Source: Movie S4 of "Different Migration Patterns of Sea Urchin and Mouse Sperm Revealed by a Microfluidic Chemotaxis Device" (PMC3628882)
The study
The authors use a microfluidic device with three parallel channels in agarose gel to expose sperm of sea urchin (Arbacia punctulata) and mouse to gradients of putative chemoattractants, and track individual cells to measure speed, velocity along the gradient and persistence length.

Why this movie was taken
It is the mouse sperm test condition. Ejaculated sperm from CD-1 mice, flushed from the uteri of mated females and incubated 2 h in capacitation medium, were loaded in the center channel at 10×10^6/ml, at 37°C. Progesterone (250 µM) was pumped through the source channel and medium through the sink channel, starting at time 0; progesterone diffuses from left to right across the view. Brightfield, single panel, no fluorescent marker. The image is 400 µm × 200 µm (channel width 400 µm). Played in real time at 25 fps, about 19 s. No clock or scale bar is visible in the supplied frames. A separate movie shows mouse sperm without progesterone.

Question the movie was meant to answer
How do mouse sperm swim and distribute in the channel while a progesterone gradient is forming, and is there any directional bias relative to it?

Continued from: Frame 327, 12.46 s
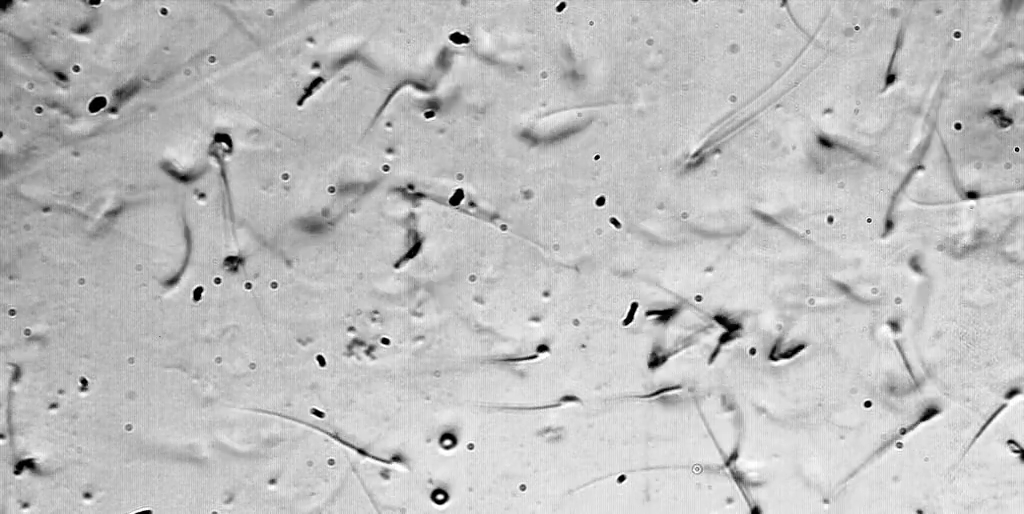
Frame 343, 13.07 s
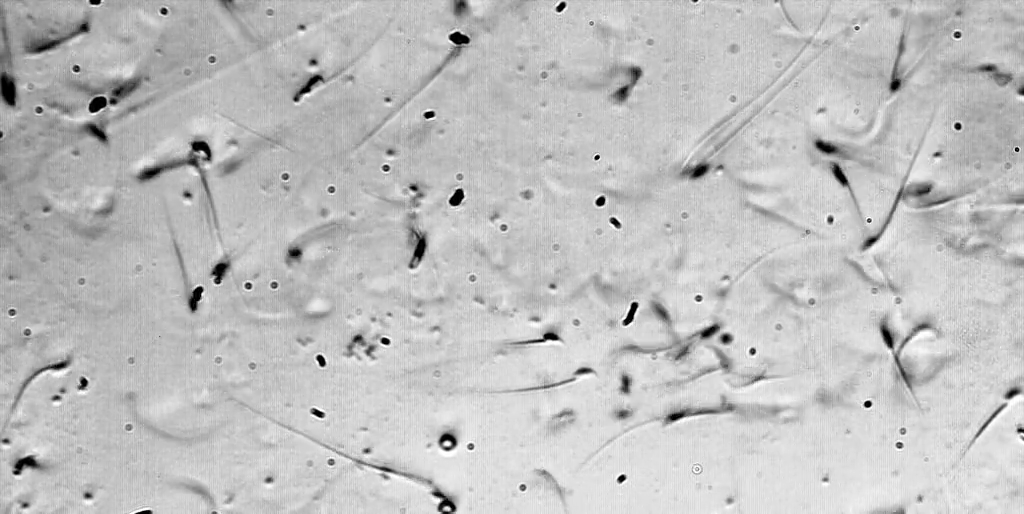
Two sperm swimming nearly opposite ways meet close to head-on and pass, showing how a swimmer can keep its course through contact. In the crowd farther from the source, they line up head to head at 12.65 s. If followed correctly, one then carries its head about 40 µm from 12.58 to 13.07 s (80 µm/s), mostly across the gradient, while the other shifts within roughly 10 µm.

Nearby, a V-folded sperm snaps straight within about 0.07 s, reorients and probably runs 25 µm toward the source before bending deeply again. Such fast alternation fits hyperactivation, probably driven by calcium-sensitive dynein asymmetry.

The oblique swimmer, if correctly identified, advances about 25 µm away from the source and across the gradient, regaining 40 µm/s. The upper-left cell jumps about 6 µm toward the source as its touching neighbour straightens that way, supporting towing. The apparent pair no longer creeps toward the source. Contact and individual beating still explain these paths; no common drift toward progesterone appears.

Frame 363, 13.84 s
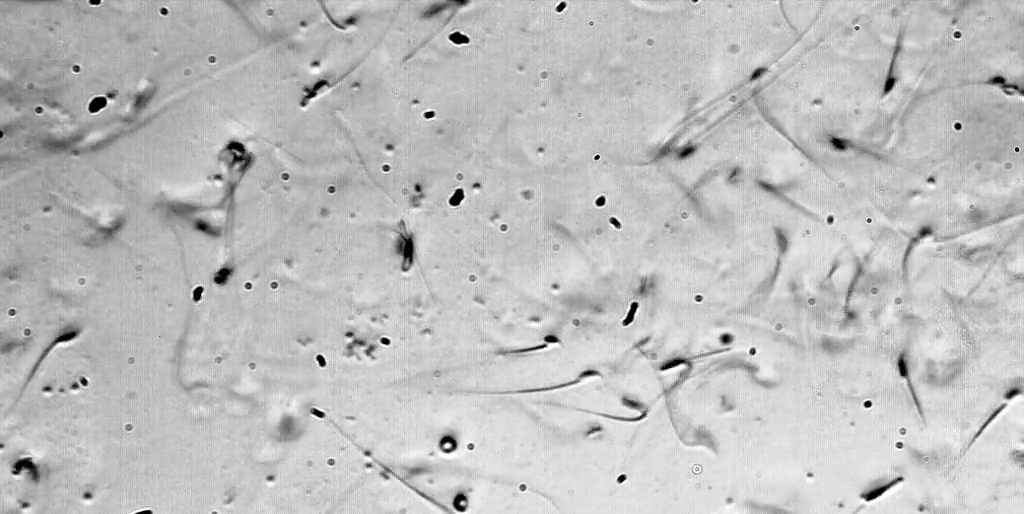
Vigorous flagella here turn large side-to-side swings into some net progress. Right of centre, one sperm, if followed correctly, swings its head about 20 µm one way and then roughly as far across the gradient between 13.57 and 13.84 s, while its flagellum goes from almost straight to deeply arched and opens again. It gains only about 20 µm overall, across the gradient and away from the source. This fits hyperactivation, with much of the thrust spent on yaw.

A sperm near the upper-left cell also zigzags, working about 25 µm across the gradient by 13.72 s. The upper-left cell swings its head about 14 µm away from the source as the neighbour touching it curls, while the dark body lying along its tails, some 48 µm from the head, hardly moves. That body was absent in the first seconds and arrived around 7 s, so it is probably another sperm; the head is probably being swung about contact there.

The apparent pair resumes creeping toward the source, so its earlier halt was only a pause. The two lower-centre sperm barely move. These mixed responses still show no common drift toward progesterone.

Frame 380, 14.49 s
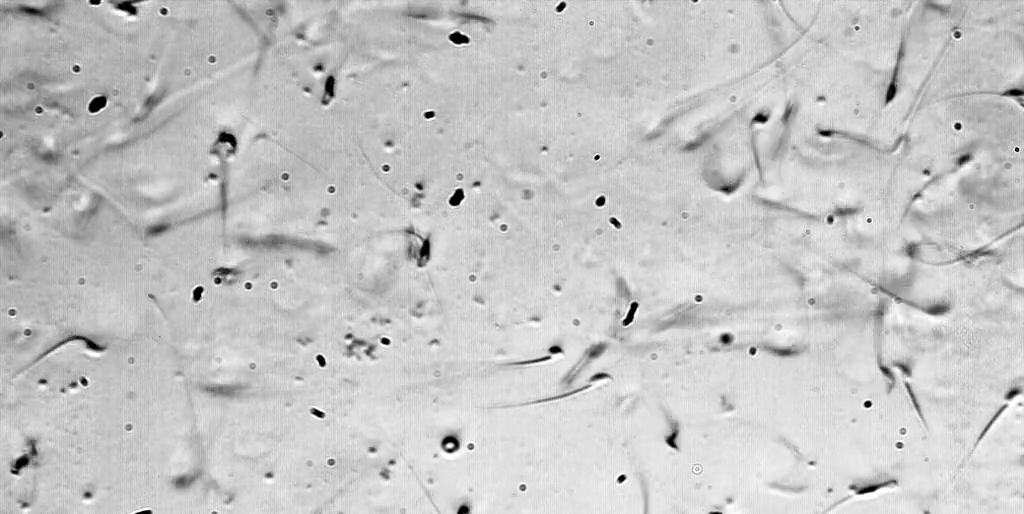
Free sperm convert beating into runs here while others spend it bending or pulling on a neighbour. Right of centre, two sperm come side by side at 13.95 s. The one that remains, if followed correctly, folds its front into a hook by 14.07 s, reopens, and keeps its front within about 10 µm until 14.37 s. It then jumps roughly 20 µm across the gradient and away from the source, ending against an almost immobile sperm. Such a bend-then-lunge fits hyperactivation or release from a sticking point.

In the lower source-side region, a swimmer travels about 25 µm, mostly across the gradient, at near 50 µm/s. At the far source side, another creeps about 13 µm away as its flagellum arches. The oblique swimmer has probably left the view.

The upper-left cell's head first swings farther from the source, then about 11 µm back toward it as its touching neighbour reaches that way, which supports towing. The dark body at its tails stays within about 3 µm, but the gap between them widens from about 48 to 53 µm, so the head is not swinging on a rigid arm. Progesterone still produces no visible common drift.

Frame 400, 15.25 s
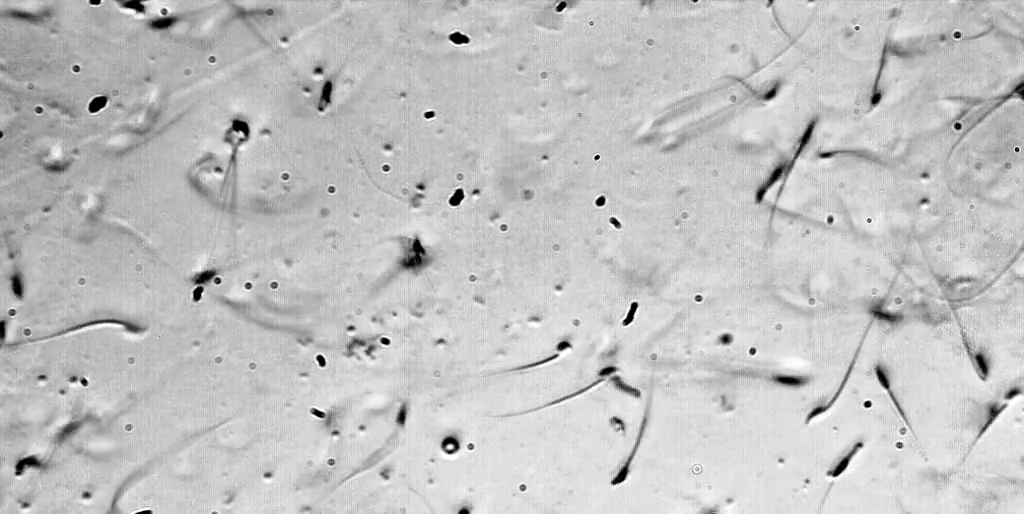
Vigorous sperm still trade thrust between short runs and sharp bends. Right of centre, one carries its head about 30 µm toward the source by 14.99 s (roughly 60 µm/s), with its flagellum trailing in a smooth curve, then gains almost nothing. Nearby, if followed correctly, another heads away at over 100 µm/s and nears the view's edge by 14.87 s. The same gradient region thus contains opposite runs.

Below centre, a sperm curls tightly around 14.87 s and probably unfolds with its head pointing across the gradient by 15.25 s. In the crowd above, S-shaped and hooked flagella give way to nearly straight cells. Both fit hyperactivated bending that redirects a cell, although overlap makes identities uncertain.

The arched far-source-side sperm keeps a slow pace away, about 15 µm. The dark body at the upper-left cell's tails shifts about 7 µm toward the source while that cell's head moves the other way, opening the gap between them to nearly 60 µm. They are therefore more likely two sperm in loose contact than two ends of one cell; a neighbour curling beside the head may add torque. Common drift toward progesterone remains absent.

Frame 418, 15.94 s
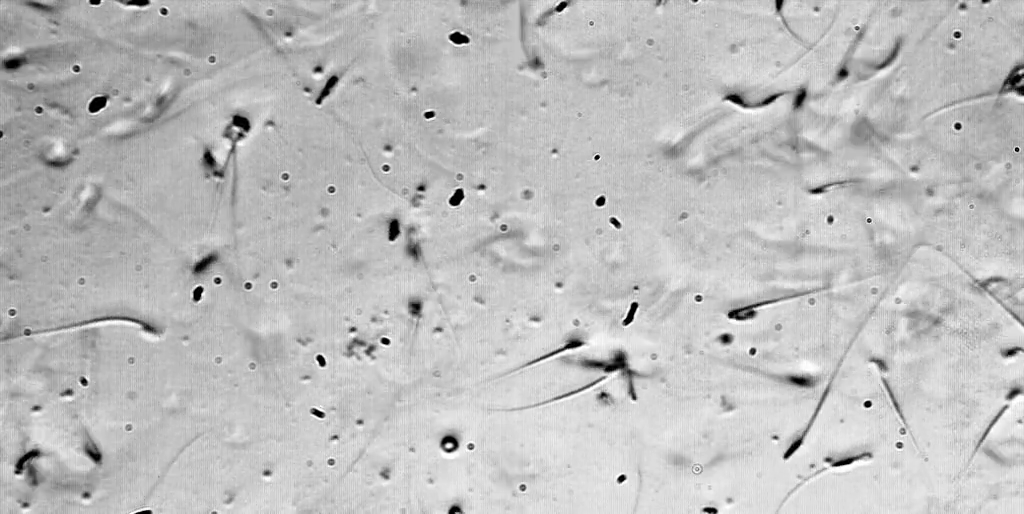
Progressive sperm and sperm beating in place again share the same gradient region, and the fastest runs still have deep bends in them. Right of centre, one sperm, if followed correctly, works about 58 µm toward the source (roughly 85 µm/s), zigzagging on the way and ending with a hairpin at its front. In the source-side half, another probably climbs about 40 µm, almost entirely across the gradient, after passing through a wide arc. Nearer the far side, a third moves about 17 µm, mainly across the gradient.

Other flagella turn or strain without travelling. One lower sperm right of centre rotates roughly 45° in place, ending with its head away from the source, which suggests a sticking point. Beside the two slow lower-centre sperm, another extends, folds and splays within about 20 µm, probably held by contact. The far-source-side cell adds about 7 µm away.

Nothing here suggests that progesterone aligns these headings.

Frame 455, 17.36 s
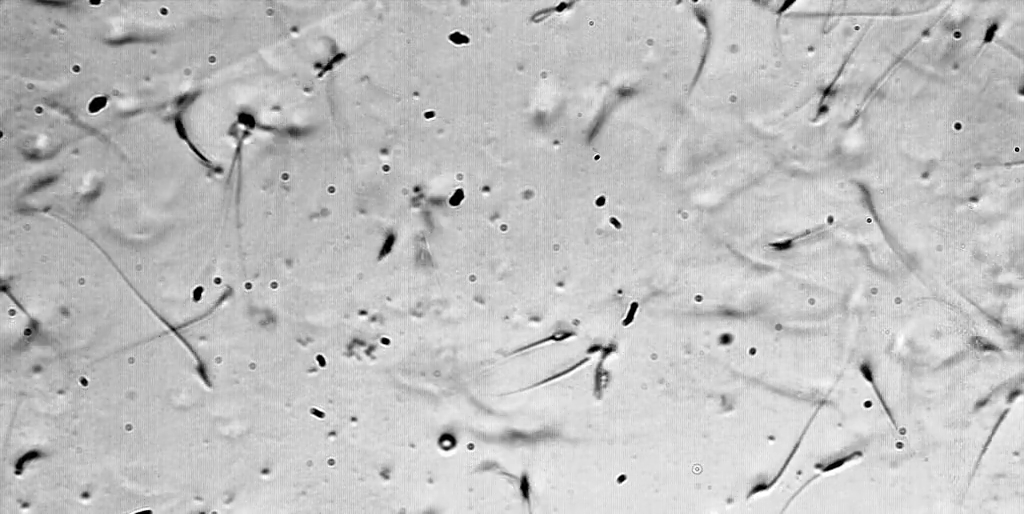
Contact now appears to transmit force between sperm. In the source-side half, one swimmer, if followed correctly, arches and then drives obliquely toward the source and across the gradient, covering about 50 µm between 16.40 and 17.13 s (near 70 µm/s). From 17.24 s its head works against a nearly immobile sperm, and that sperm, steady to within about 2 µm beforehand, is displaced about 7 µm across the gradient by 17.36 s, with almost no shift toward or away from the source. The timing and the swimmer's own course across the gradient at contact make a shove likelier than renewed swimming, though overlap leaves the exact distance uncertain.

Right of centre, a gently arched sperm works about 27 µm obliquely toward the source by 16.90 s, then stalls as its flagellum straightens, consistent with falling thrust. A long sperm below it yaws its head over some 14 µm while gaining only slowly.

The far-source-side cell, until now moving mainly away from the source, turns to travel equally away and across, about 29 µm. At lower centre, a contacting front end swings from pointing away to pointing across within 0.25 s. Still no common drift toward progesterone appears.

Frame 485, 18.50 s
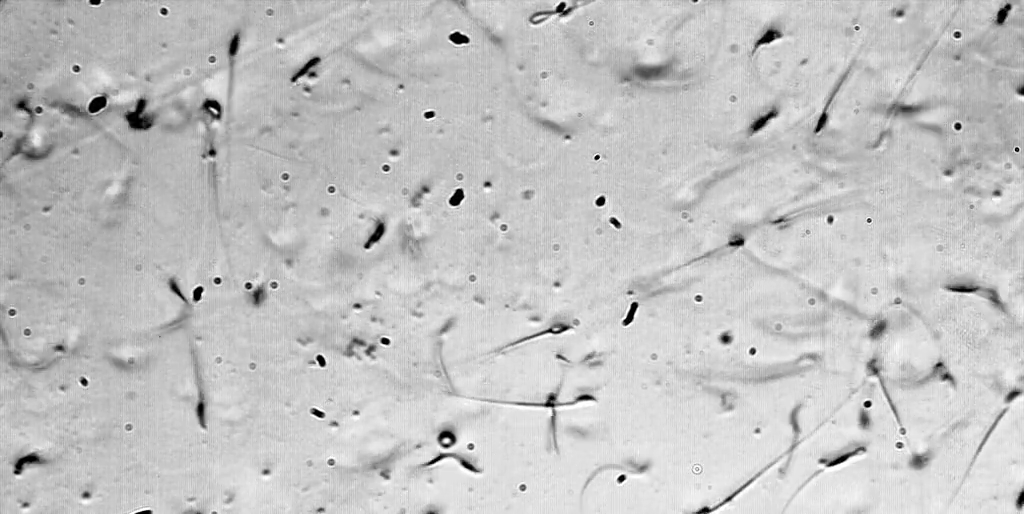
One sperm swings its front around with a single deep bend, showing how strongly hyperactivation-like beating can alter a heading. In the lower source-side half, it works about 10 µm away from the source until 17.93 s, closes its front into a hairpin by 18.31 s, then points back toward the source and across the gradient, its front displaced roughly 35 µm. Calcium-dependent asymmetric dynein activity probably drives such a bend. Whether this is a lasting turn or one swing of a large beat cannot be told from a fraction of a second, and debris and another flagellum lie beside it, so contact is an alternative to chemotactic steering.

The neighbour touching the upper-left cell stretches across to its head by 18.31 s, then curls up compactly, and the head jumps about 14 µm toward the source. This is the strongest support yet for towing.

The far-source-side cell, if correctly identified, gains about 14 µm, now nearly all across the gradient. A long sperm right of centre runs obliquely toward the source at about 20 µm/s. Headings stay mixed, with no visible common drift toward progesterone.

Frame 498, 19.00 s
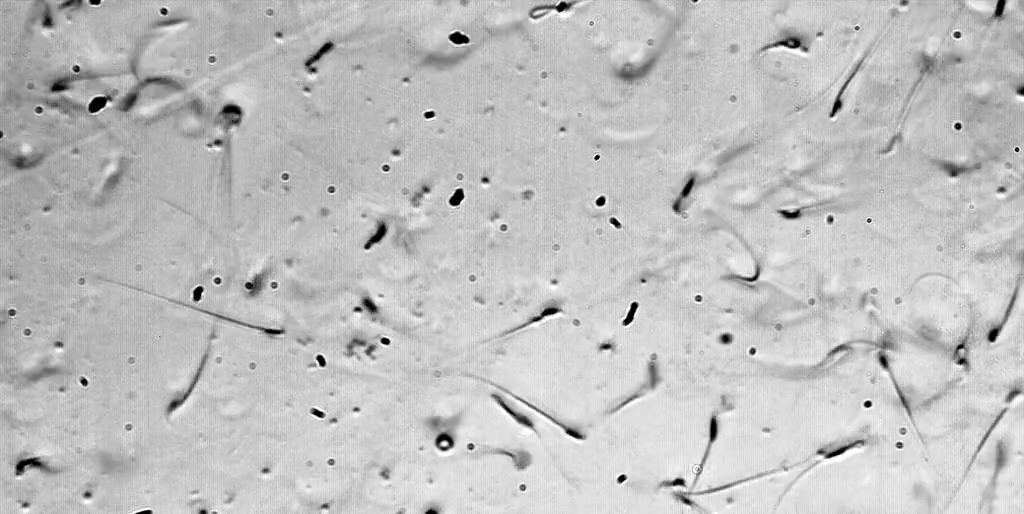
Two vigorous sperm show how little a single heading predicts where a cell will go. In the lower source-side half, the sperm that had just pointed toward the source flips its front again near the debris, and by 18.73 s it has moved about 40 µm to face away from the source. Its straightened flagellum then adds only a few micrometres, so the apparent turn was probably one swing of a deep, hyperactivated beat.

Right of centre, another sperm, if followed correctly, alternates C-shaped arcs with a brief straight phase yet gains about 45 µm obliquely toward the source and across the gradient, near 90 µm/s. Large bends can therefore drive net progress.

The upper-left cell shifts about 7 µm away from the source, mostly before its neighbour reaches its head at 18.66 s and as another sperm arches over it. It is not pulled back, so contact in general explains its motion better than towing by one partner.

The clip closes with headings as mixed as at the start and no visible common drift toward progesterone; a bias of only a few micrometres per second would be hidden among swings of this size.

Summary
Capacitated mouse sperm swim by dynein-driven flagellar bending, and the fixed debris (no net shift over 19 s) shows that bulk flow is not carrying them. Progress varied from cell to cell and with contact. An oblique swimmer with shallow beats kept 30-45 µm/s from about 9 to 13 s. Faster runs carried large bends: about 70 µm away from the progesterone source by 3.21 s, 95 µm toward it by 5.43 s with the front swinging nearly square across its path, and others at 15.94 and 19.00 s. Deep bends therefore do not simply stop a cell. They fit hyperactivation, probably supported by CatSper calcium entry, and elsewhere they gained little ground (4.09, 12.46 s) or preceded a run (11.09 s). Other sperm stayed slow or loosely attached. Contact added stalls, an apparent release (7.34 s) and probably a shove (17.36 s). The upper-left sperm wandered back and forth by tens of micrometres without sustained progress. The mix of behaviours persisted to the end, with no sign of a population-wide switch in swimming mode.

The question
The movie shows how the sperm swim and gives no evidence of a directional bias. Headings are mixed, speeds range from near zero to over 100 µm/s, and cells are spread across the channel at several depths. Opposing runs appear at 3.21, 5.43, 9.48 and 15.25 s. Tracking of moving sperm parts gives a mean velocity along the gradient of about -0.1 µm/s (95% range about -2 to 2; negative is toward the source), with 48% heading toward the source. The no-progesterone movie gives 0.3 µm/s (-2 to 2.5), 47% and a similar spread of track speeds. The source-side half holds a steady 44-46% of tracked parts, so the uneven spread is not a response. Strong attraction during this clip is therefore unlikely. The tracks are short and include flagella as well as heads, so a bias below about 3 µm/s cannot be excluded. How far the gradient had formed is not visible, and a slow redistribution would need a longer recording.

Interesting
1. A stalled sperm bent its front sharply against a nearly immobile one, slipped past (7.34 s) and ran out of view at about 120 µm/s. Hyperactivation may help sperm escape sticking, as proposed for the oviduct (PMC9019019), but a third sperm was beating at the same contact. Confidence is moderate for the release and low for cause. Compare release rates in wild-type and CatSper-null sperm on adhesive surfaces, at low density.

2. The upper-left sperm moved about 27 µm toward the source by 6.38 s and largely back by 10.36 s. Two tail-like lines diverge from its head at 0.00 and 6.38 s, and a dark body that joined its tails around 7 s later drew away, from about 48 to nearly 60 µm (13.84-15.25 s). It may be two or more sperm stuck together, moved by their own beating and by neighbours. Confidence is moderate that several cells are involved and low for the force. Label membranes and nuclei, image in three dimensions, and vary sperm density.

3. Nearby sperm differ greatly, and some switch between deep bends and runs within a second (11.09, 13.07 s). This could reflect uneven capacitation or calcium fluctuations. Confidence is high for the diversity and low for cause. Image calcium and beat shape together in single cells, with and without progesterone.

